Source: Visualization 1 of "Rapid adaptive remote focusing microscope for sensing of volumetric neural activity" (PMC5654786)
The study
The authors build a line-scanning two-photon microscope in which a deformable mirror shifts the focus, so that a volume can be imaged without moving the objective or specimen. They try it on the brain of living, awake Drosophila.

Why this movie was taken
It is the live recording used for the odor experiment. Adult flies (LexAop-GCaMP6f; 247-LexA::VP16, 3 to 8 days old) express the calcium sensor GCaMP6f (green, brighter when calcium rises) in mushroom body Kenyon cells; the cell bodies are imaged through the opened head capsule. The five images side by side appear to be five consecutive z-slices of one volume, each about 5 µm thick and 5 µm apart, 50 × 80 µm according to the paper. About 2 volumes per second; clock in seconds at lower right. Odors came in an air stream: IAA 5 s, air 12 s, MCH 8 s, air 10 s, OCT 5 s; when this starts, or whether it repeats, is not marked in the frames shown. No movement correction was applied. No scale bar.

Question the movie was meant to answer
Does fluorescence in the Kenyon cell bodies change during the recording, and if so when, where and in which slices?

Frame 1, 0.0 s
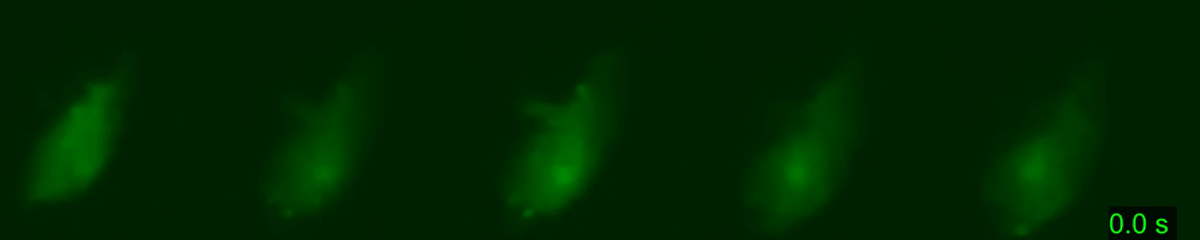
Kenyon cells are the intrinsic neurons of the mushroom body, the fly's centre for odor learning. About 2,000 per hemisphere pack their small cell bodies around the calyx, where their dendrites receive odor input from antennal-lobe projection neurons; their axons run through the peduncle to the lobes. In earlier work, each odor drove only a small fraction of these cells, because a cell needs several coincident inputs to spike and the APL neuron feeds inhibition back onto the population [PMC7541083]. Spiking and synaptic drive let calcium in, and GCaMP6f reports the rise, even in the soma. The experiment asks whether IAA, MCH and OCT evoke such rises, and at which depths.

At the start, GCaMP6f already marks a tapered cluster in all five slices. The first slice is fairly evenly lit. The second looks like a dimmer copy of the third, side projection included, so those two probably sample largely the same cells. A brighter focus recurs from the second to the fifth slice. It therefore probably extends through roughly 10 µm, deep for one Kenyon soma, and may be a neurite bundle, stacked cells or axial blur. Individual somata are not clearly resolved. A single frame cannot separate sensor expression from resting calcium or ongoing activity, so I take this only as a provisional baseline.

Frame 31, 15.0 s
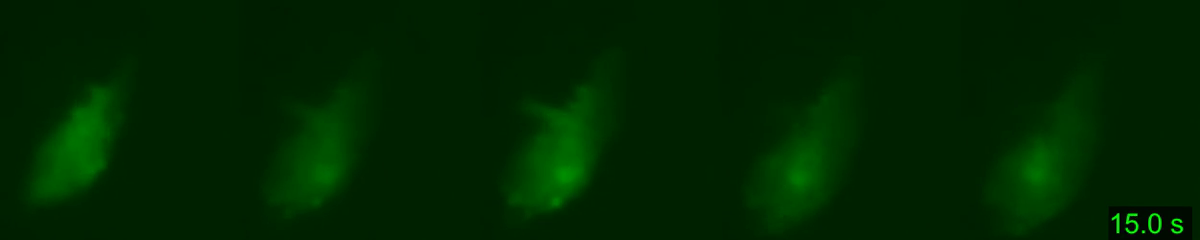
The Kenyon cells show no sustained, population-wide calcium rise in these 15 s; GCaMP6f in the first slice stays at about its starting level, and the deep focus persists. By 1.0 s the third, fourth and fifth slices brighten slightly together, and in the same second a bright spot at the cluster's lower edge in slices two and three gives way to one nearby, which stays. A flank bulge then comes and goes in the fourth slice. Calcium does not move somata, so a small brain shift or change in sampled depth probably brought different cells into these planes, and the early brightening, which fades by about 7 s, is better explained that way than by activity.

A small spot on the edge of the first slice is absent at 0 s, present for most of the following seconds, and nearly lost at 5, 10 and 15 s. It dims when that slice's outline shifts, so movement in and out of the plane probably explains its flicker too.

A brief, sparse response remains possible, since GCaMP6f can rise and decay within seconds, but nothing here ties one to an odor. The first frame is therefore an imperfect baseline for single spots.

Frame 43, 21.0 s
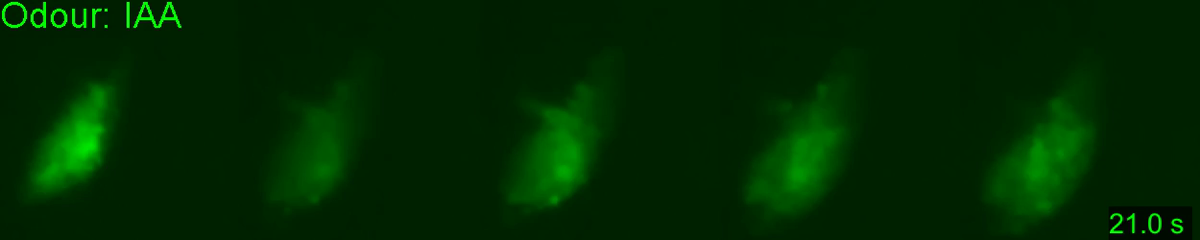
The Kenyon cells now respond as IAA (isoamyl acetate) is announced: between 20.5 and 21 s, GCaMP6f brightens strongly in the first and fifth slices, clearly in the fourth, slightly in the third, and hardly at all in the second. Projection neurons probably carry the odor signal to the calyx, where Kenyon cell depolarization and spiking admit calcium.

The rise is patchy: it peaks along one side of the first slice, grains in the fifth may be individual active somata, and the small rise in the third is strongest on the flank above the deep focus. Blur and neurites could make a sparse response look broader. The first slice largely keeps its outline, so a shift alone explains its brightening poorly; the fourth and fifth change shape somewhat, so movement may contribute there. The air stream itself could also contribute.

Before the label, the first slice's edge spot is bright at 16–16.5 and 18.5 s but nearly missing at 18 s. It brightens and dims as the slice shifts, so it is probably a cell or neurite slipping in and out of the plane rather than spontaneous activity.

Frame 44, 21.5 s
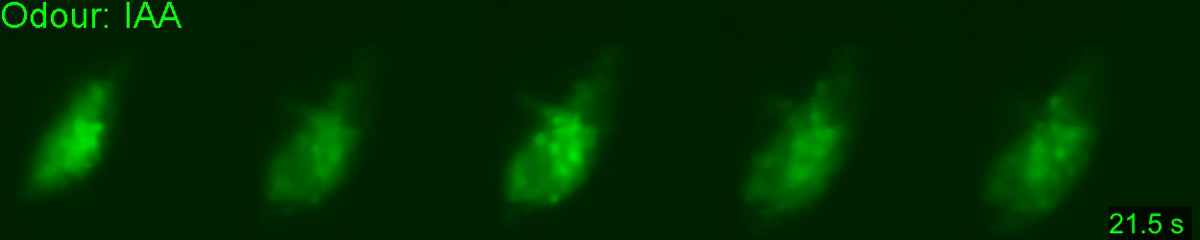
The Kenyon cell response to IAA now extends through all five slices: within one volume, GCaMP6f rises sharply in the second and third, more in the fourth, and stays high in the first and fifth. The weak change in the middle slices at 21.0 s was therefore a later sampling of the onset or a later onset, not a lack of response. At 21.0 s the response was graded, weakest in the second slice, then larger in the third, fourth, and finally the fifth and first. That order fits planes scanned one after another, with the first displayed slice acquired last. In the quiet period before the odor, shifts of the first slice also tend to reach the second in the next volume. A travelling wave fits poorly, because the first and second slices lie at opposite ends of the order.

In the third slice, several compact spots appear beside the brightened deep focus, on a broader rise that covers nearly the whole labelled cluster. These are probably active somata, with blur and neurites adding the diffuse part. The spot at the lower edge keeps its place and barely brightens, which argues against a sideways shift and fits cell-to-cell differences in calcium; a small focus change could still sharpen some spots. In earlier work, APL inhibition and high spike thresholds kept such responses selective.

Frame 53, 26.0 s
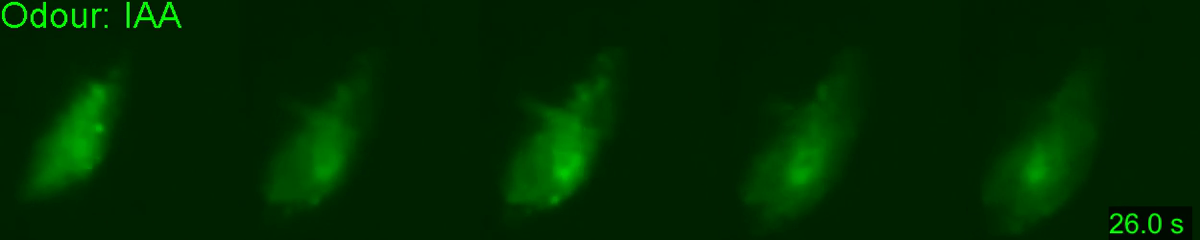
The Kenyon cells keep building their calcium response for about 3.5 s, then lose about half to two thirds of it between 25.0 and 26.0 s. From 21.5 to 25.0 s GCaMP6f climbs by roughly a third to a half in the first and third slices, so calcium entry outpaces clearance during the pulse. It then falls in all five slices and the grains vanish from slices three to five, leaving the deep focus to stand out. That focus rose by about half during the odor and is still well above rest at 26.0 s, so it is part of the response and recovers more slowly than its surroundings, perhaps as a neurite bundle pooling many cells.

The spot at the lower edge of the third slice keeps its place and brightness, so a shift or general dimming explains the loss poorly. The IAA label is still on, but the planned 5 s are about over, so odor drive is probably ending; adaptation or APL inhibition could also contribute.

The rise needs continued calcium entry, though not necessarily steady spiking. In the third slice a flank patch that was bright at onset dims slightly while patches nearer the side projection keep rising, suggesting different time courses among cells. Small spots in the tapered end become clearer late and remain, perhaps late activity or a slight focus change.

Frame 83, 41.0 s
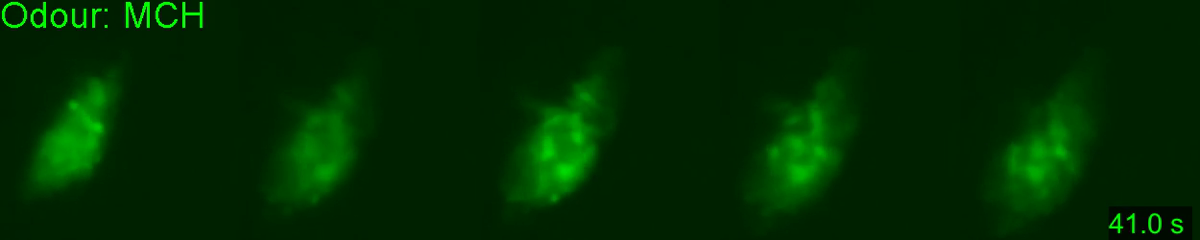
The Kenyon cells first finish recovering from IAA, then respond again to MCH (4-methylcyclohexanol). Once the IAA label is gone, GCaMP6f sinks further to a low, smooth level by about 31 s and stays there at 33.5 s, as calcium is cleared. If air kept flowing in this gap, as the protocol implies, steady air alone does not sustain the response. The gap is about 9 s, not the listed 12 s, so those durations are only approximate.

At 35.5 s, with MCH labelled, calcium rises in the first and fifth slices, less in the fourth, and in the third mainly at one flank spot above the deep focus, the same place that led at IAA onset. By 36.0 s all five slices respond, more patchily than to IAA. In the third slice, bright patches, probably one or a few active somata each, surround a dimmer core. The deep focus brightens too, as it did for IAA. The lower-edge spot stays put, making sideways movement an unlikely cause.

The response persists at 41.0 s, but its pattern shifts: the early flank signal beside the core fades within about 2 s, while patches toward the tapered end strengthen. In the first slice GCaMP6f climbs, and by 38 s a thin bar with brighter ends, absent during IAA, lights up across the cluster; it is probably a neurite or adjoining somata. MCH probably recruits a partly different Kenyon cell set.

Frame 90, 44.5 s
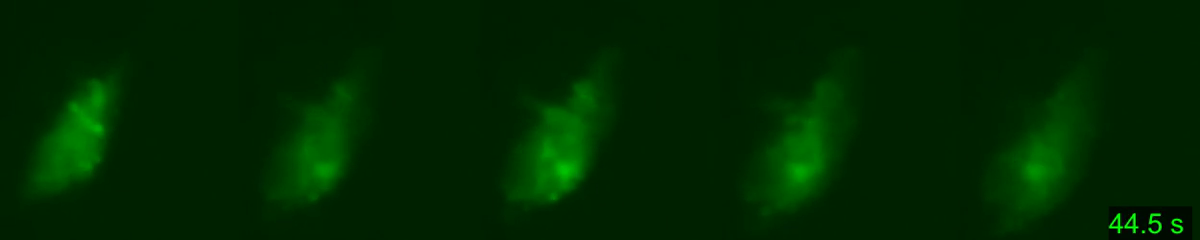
The Kenyon cells hold their MCH response through 42.0 s, then lose much of it by 43.0 s, as calcium entry falls and clearance takes over. The first and fifth slices drop first, by 42.5 s, while the second and third hold until then, the same half-second lag as at onset. The loss also looks different with depth: the fourth and fifth slices drop from many bright grains to a smooth glow around the deep focus, while the third dims but keeps some patches at 44.5 s. Those cells may clear calcium more slowly or stay active longer; in earlier work, Kenyon cell somata kept odor-specific calcium patterns after the odor ended [PMC5960692]. The overall outlines hold, though a small focus change could help blur the grains.

The response has lasted at least 6 s, longer than for IAA, as expected from the longer pulse. The MCH label stays on until 43.5 s, so this drop, like that after IAA, precedes label-off. Imprecise labels could explain this, as could adaptation or APL inhibition.

In the first slice the surrounding cells dim, but the thin bar persists. It was not visible before MCH, so it is not simply a bright resting structure: slower calcium decay in a neurite or a few somata is more likely, unless a focus change brought it into the plane.

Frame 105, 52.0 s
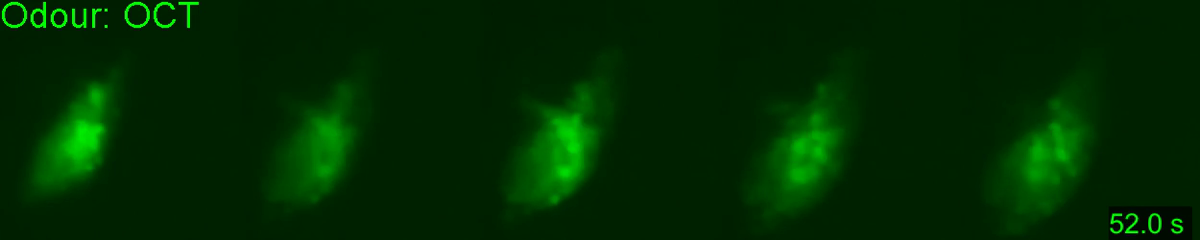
The Kenyon cells first clear the remaining MCH-evoked calcium, then respond to OCT (3-octanol). GCaMP6f in the third slice loses its lingering patches by about 47 s, leaving a smooth glow and the deep focus at 49.5 s. Those cells were therefore slower to recover, not permanently bright. The bar in the first slice weakens to about half but can still be made out at 50.5 s, which favours slow decay over resting signal.

At 51.0 s OCT has raised calcium in the first and fifth slices and partly in the fourth, while the third shows mainly one flank spot and the second stays near baseline. By 51.5 s all five respond. The order matches IAA and MCH, which supports a fixed scan sequence. The first spot to light in the third slice is also the same for all three odors, so it may mark broadly tuned cells, or a reaction to the odor valve or air.

In the third slice, OCT drives a band along that flank, from near the side projection to the deep focus, leaving the opposite side dim. The lower-edge spot again stays put, arguing against a sideways shift. This pattern differs clearly from the MCH ring but lies largely within the region that IAA lit, in the first slice as well. OCT therefore probably shares many Kenyon cells with IAA and fewer with MCH.

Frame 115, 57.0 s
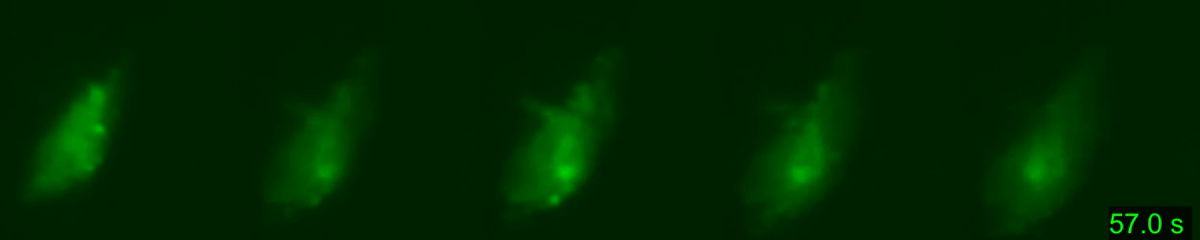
The Kenyon cells hold their OCT response until about 55.0 s, then lose most of it by 57.0 s, as calcium entry falls and clearance takes over. The response lasts a little over 4 s, close to that for IAA and shorter than for MCH, so duration roughly follows the planned pulse. As before, the fall begins before the label disappears.

The slices differ before the fall. In the first, GCaMP6f climbs until 55.0 s, whereas the fifth sags from about 52.5 s while the odor is still labelled, so some cells there may adapt or be inhibited, or drift slightly out of focus. The first slice then drops by 55.5 s, while the others drop mainly by 56.0 s, the fourth and fifth further than the second and third. The first slice also led at onset, so a fixed timing offset between slices probably explains part of the lag; slower decay in some cells could add to it.

In the first slice the bright core fades, but a small spot on its edge stays in place. This is probably a soma or neurite with high resting signal or slower decay. The lower-edge spot in the third slice also persists as its neighbours dim, and the deep focus stands out again, so neither loss of signal overall nor a sideways shift explains the decline well.

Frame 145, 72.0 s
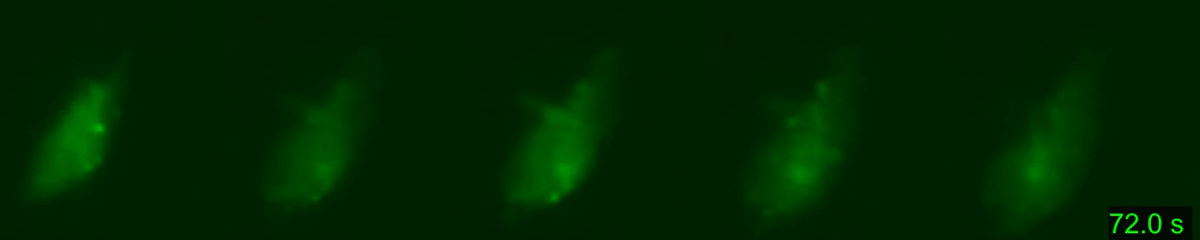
The Kenyon cells finish recovering from OCT and then stay quiet as a population. In the third slice, the remaining band beside the deep focus fades mostly by 59.5 s, and by 62 s GCaMP6f has settled to a smooth, low glow that holds to 72.0 s. Calcium entry has probably fallen to its resting rate while pumps and exchangers restore the baseline. The deep focus loses its odor-evoked excess but does not vanish, supporting a mix of resting signal and responding cells.

No odor label or population-wide rise appears in these 15 s, so the three responses look tied to the odor pulses rather than to a spontaneous rhythm.

By 72.0 s, the fourth slice shows small spots near the side projection and tapered end, with a bulge on one flank, while the other slices stay low. A few spontaneously active cells could do this, but the changed outline, as at 2.5 to 5 s, makes a local shift or focus change at least as likely.

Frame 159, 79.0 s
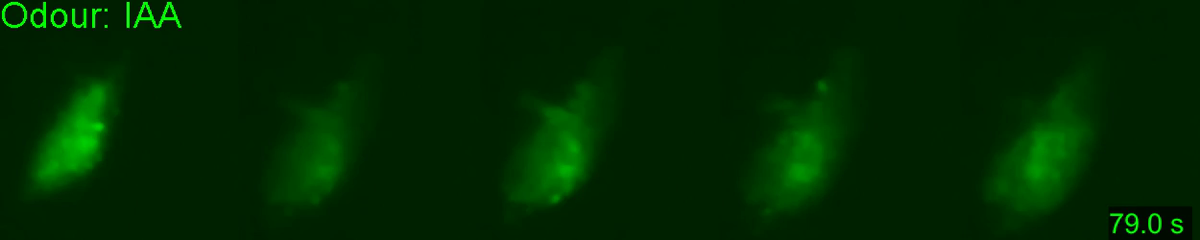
The Kenyon cells answer a second IAA pulse after about 20 s at rest, so the odor series repeats and the population has recovered enough to respond again. GCaMP6f stays low through 78.0 s; by 79.0 s, with the label on, it rises strongly in the first slice and clearly in the fourth and fifth. The third gains a few patches along the flank near the deep focus, while the second barely changes. The first IAA pulse recruited the slices in much the same order, which supports a fixed scan sequence, though consistently slower cells could do the same. Projection-neuron input is probably driving calcium entry again.

Before the pulse, the edge spot in the first slice nearly vanishes at 73.0 s and returns brighter at 74.5 s with a neighbour, as the outline changes; small spots in the fourth slice also come and go. Slight brain or focus movement probably explains much of this, but not the far larger rise at 79.0 s.

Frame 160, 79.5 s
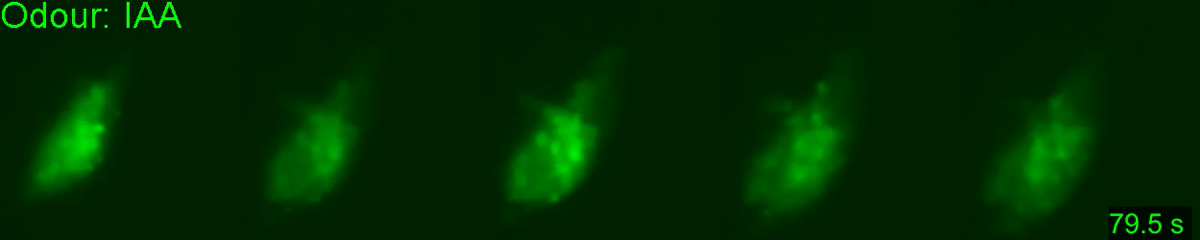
The Kenyon cell response to the second IAA pulse spreads to all five depths within one volume. GCaMP6f rises sharply in the second and third slices while the first stays high, the same half-second lag as in the first pulse. A repeat this close favours a fixed scan sequence over a wave of activity crossing the cluster.

In the third slice, the two patches already lit at 79.0 s brighten in place and join a band reaching toward the side projection. New compact spots, probably active somata, appear beside it, and the opposite flank rises more weakly. The lower-edge spot stays put without brightening, so a sideways shift or overall gain explains this poorly. Grains also sharpen in the fourth and fifth slices, where a small focus change could help.

Compact spots on a broader rise recall the first IAA response, but the band also resembles OCT's, so the two odors probably share some cells here.

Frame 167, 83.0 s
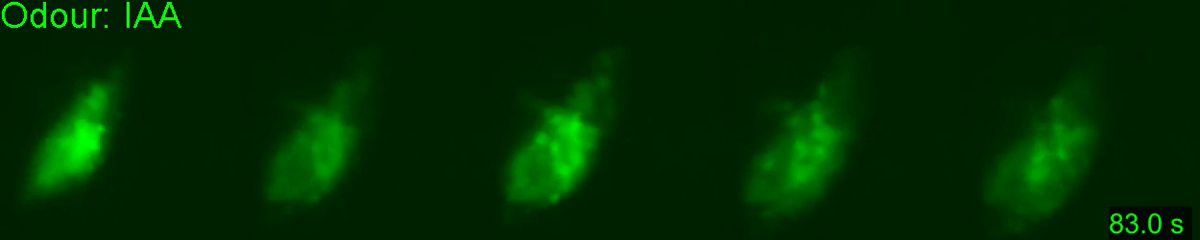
The Kenyon cells hold their second IAA response, now about 4 s old, with no general decline in any slice. As in the first pulse, continued projection-neuron input probably keeps calcium entry in step with clearance, and this fly shows no obvious sign of strong adaptation yet.

The plateau is not uniform. In the first slice, GCaMP6f builds up in a core along one flank, mostly by 80–81 s and again at 83.0 s, while the tapered end changes less. Calcium may be accumulating in strongly driven cells there, although the edge spot beside them shrinks at 80.5 and 83.0 s and recovers in between, so slight movement or focus change may contribute to the last step.

In the third slice, the band and lower-edge spot stay in place, while small spots in the tapered end become clearer from 81.0 s. Similar spots appeared late in the first IAA response, which makes late-responding cells or neurites more plausible, though a repeated focus change remains possible.

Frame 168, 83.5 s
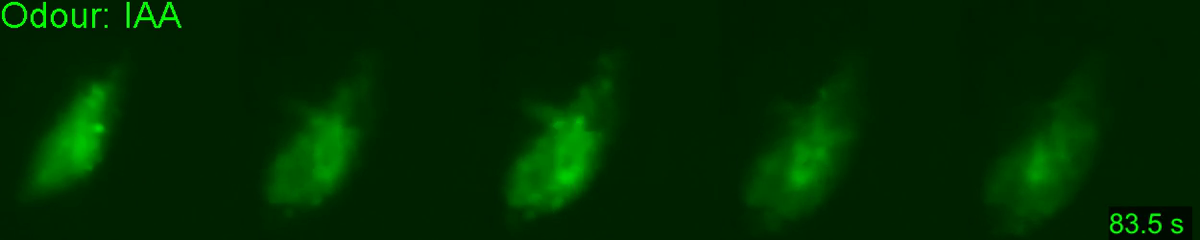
The Kenyon cells probably begin to lose their second IAA response here, about 4.5 s after onset, though the tissue or focus shifts in the same half second. GCaMP6f dims in the first, fourth and fifth slices, and the latter two lose most of their grains, leaving a smoother glow around the deep focus. The second slice changes least. The first IAA response also fell at about this age with the label still on, so odor drive is probably ending, and clearance is overtaking calcium entry.

In the third slice the band dims and several compact spots blur out while the deep focus stays bright. This time the lower-edge spot also fades, the side projection becomes clearer, and the first slice's edge spot reappears brightly as its core dims. Those changes point to different cells entering the planes, so loss of individual spots cannot be read as those cells falling silent. The coming volumes should show whether the dimming lasts.

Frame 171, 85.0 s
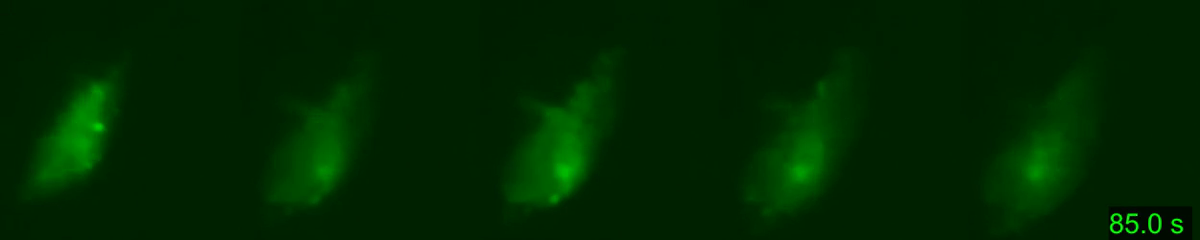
The Kenyon cells do lose their second IAA response: the dimming that began at 83.5 s lasts and deepens, as calcium clearance outpaces entry. By 84.0 s GCaMP6f has dropped sharply in the second slice, which had held until 83.5 s, and the third keeps falling; both lag the fourth and fifth, which lost half or more by 83.5 s. The middle slices lag at offset as they did at onset, which again favours a fixed scan offset. The decline also starts before the label goes off, between 84.0 and 84.5 s.

In the third slice, the lower-edge spot returns by 84.0 s and then holds its place, so its fading at 83.5 s was probably a brief shift, while the surrounding loss is mostly a real fall in calcium. The two spots near the side projection vanish in that same half second, so movement may have hastened their loss. The band then fades more gradually, leaving the deep focus and a residual glow beside it: recovery is under way but incomplete. The first slice's edge spot again outlasts its dimming neighbours.

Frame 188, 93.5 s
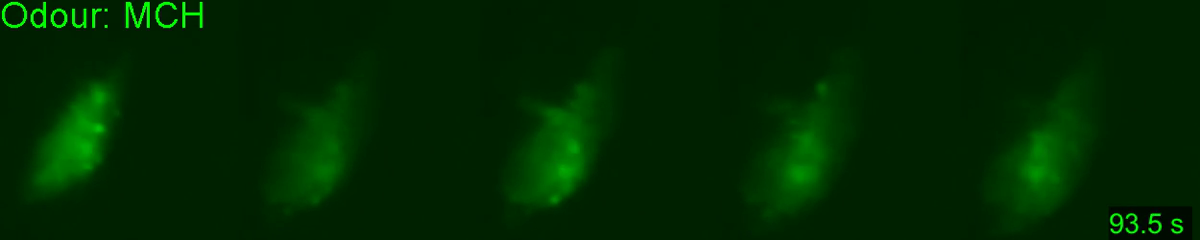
The Kenyon cells finish recovering from IAA and then begin answering the second MCH pulse, so the population can respond to a new odor about 9 s after the last label ended. GCaMP6f falls mostly by 88.0 s and stays low through 93.0 s, as clearance brings calcium back toward rest. At 93.5 s, with MCH labelled, projection-neuron input is probably driving calcium entry again.

The response is clear in the first and fifth slices and still weak in the fourth. The third brightens mainly at a flank spot above the deep focus, while the second barely changes. This graded onset recurs at every pulse so far, again favouring a fixed scan offset. The flank spot lies where the third slice also lit first for IAA, the first MCH pulse and OCT, so the earliest signal there does not depend on which odor arrives; broadly tuned cells or the opening of the odor valve could cause it.

In the first slice, separate patches rise in the tapered end and the core, probably small groups of active cells. The edge spot between them keeps its place and hardly brightens, so a shift explains the rise poorly. That spot also outlasted the recovery, which favours a bright resting structure over slow decay.

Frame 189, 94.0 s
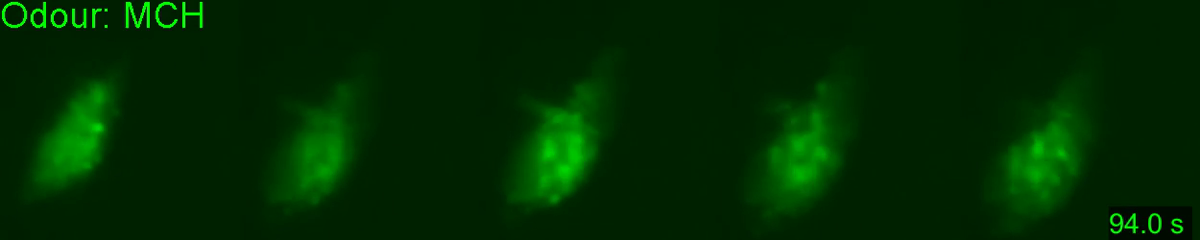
The Kenyon cell response to the second MCH pulse now reaches all five slices. GCaMP6f jumps in the second to fifth slices, most in the third, while the first, already raised at 93.5 s, gains little more. This is the same half-second lag as at earlier onsets, so it again fits a scan offset better than a travelling wave.

In the third slice, the flank spot lengthens into a patch, the deep focus brightens, and new patches appear on the opposite side, probably one or a few active somata each. Together they ring a dimmer core, as in the first MCH pulse, rather than forming the flank band seen with IAA and OCT. The flank side is brighter relative to the rest than it was at 36.0 s, so an early component there may still be near its peak. MCH probably re-recruits many of the same cells, although single somata cannot be matched with confidence.

The lower-edge spot keeps its place and even dims slightly, arguing against a sideways shift or general gain. Grains emerge across the fourth and fifth slices, but a spot in the fourth's tapered end fades, so a small focus change may contribute there.

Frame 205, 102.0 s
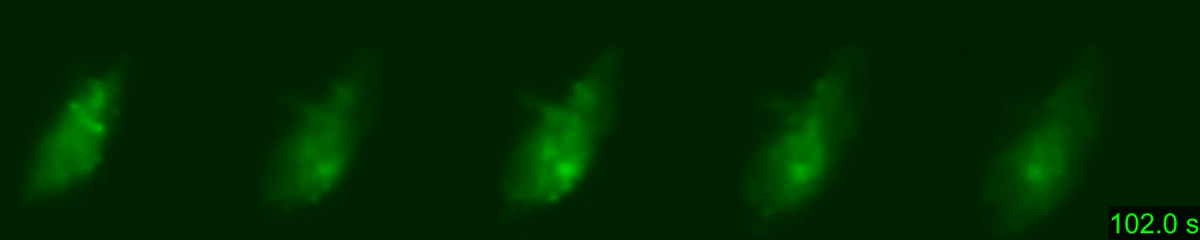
The Kenyon cells hold their second MCH response for about 7 s, then lose much of it between 100.5 and 102.0 s as calcium entry falls and clearance takes over. The first and fifth slices begin to fall by 100.5 s, the second and third half a second later. The plateau again outlasts those for IAA and OCT, so odor delivery probably sets much of its length. The label is still on at 101.5 s, so, as after the other pulses, the fall starts before it goes off.

Cells differ within the plateau. In the third slice the early flank signal fades over the first 2 s while the patch on the opposite side and the deep focus stay bright, so the ring around the dim core becomes clearer and lasts until 100.5 s. In the fifth slice, GCaMP6f in a patch beside the deep focus peaks by 95.5 s and then weakens, while the deep focus stays strong. Adaptation or APL inhibition could curb some cells more than others, though slight defocus may add to this.

By 102.0 s the fifth slice has lost its grains, while the third keeps some patches. In the first slice, a thin bar emerges by 95.5 s and outlasts its dimming surroundings, as with the first MCH pulse. This suggests MCH-responsive cells or a neurite with slow decay, though a repeated focus change is possible.

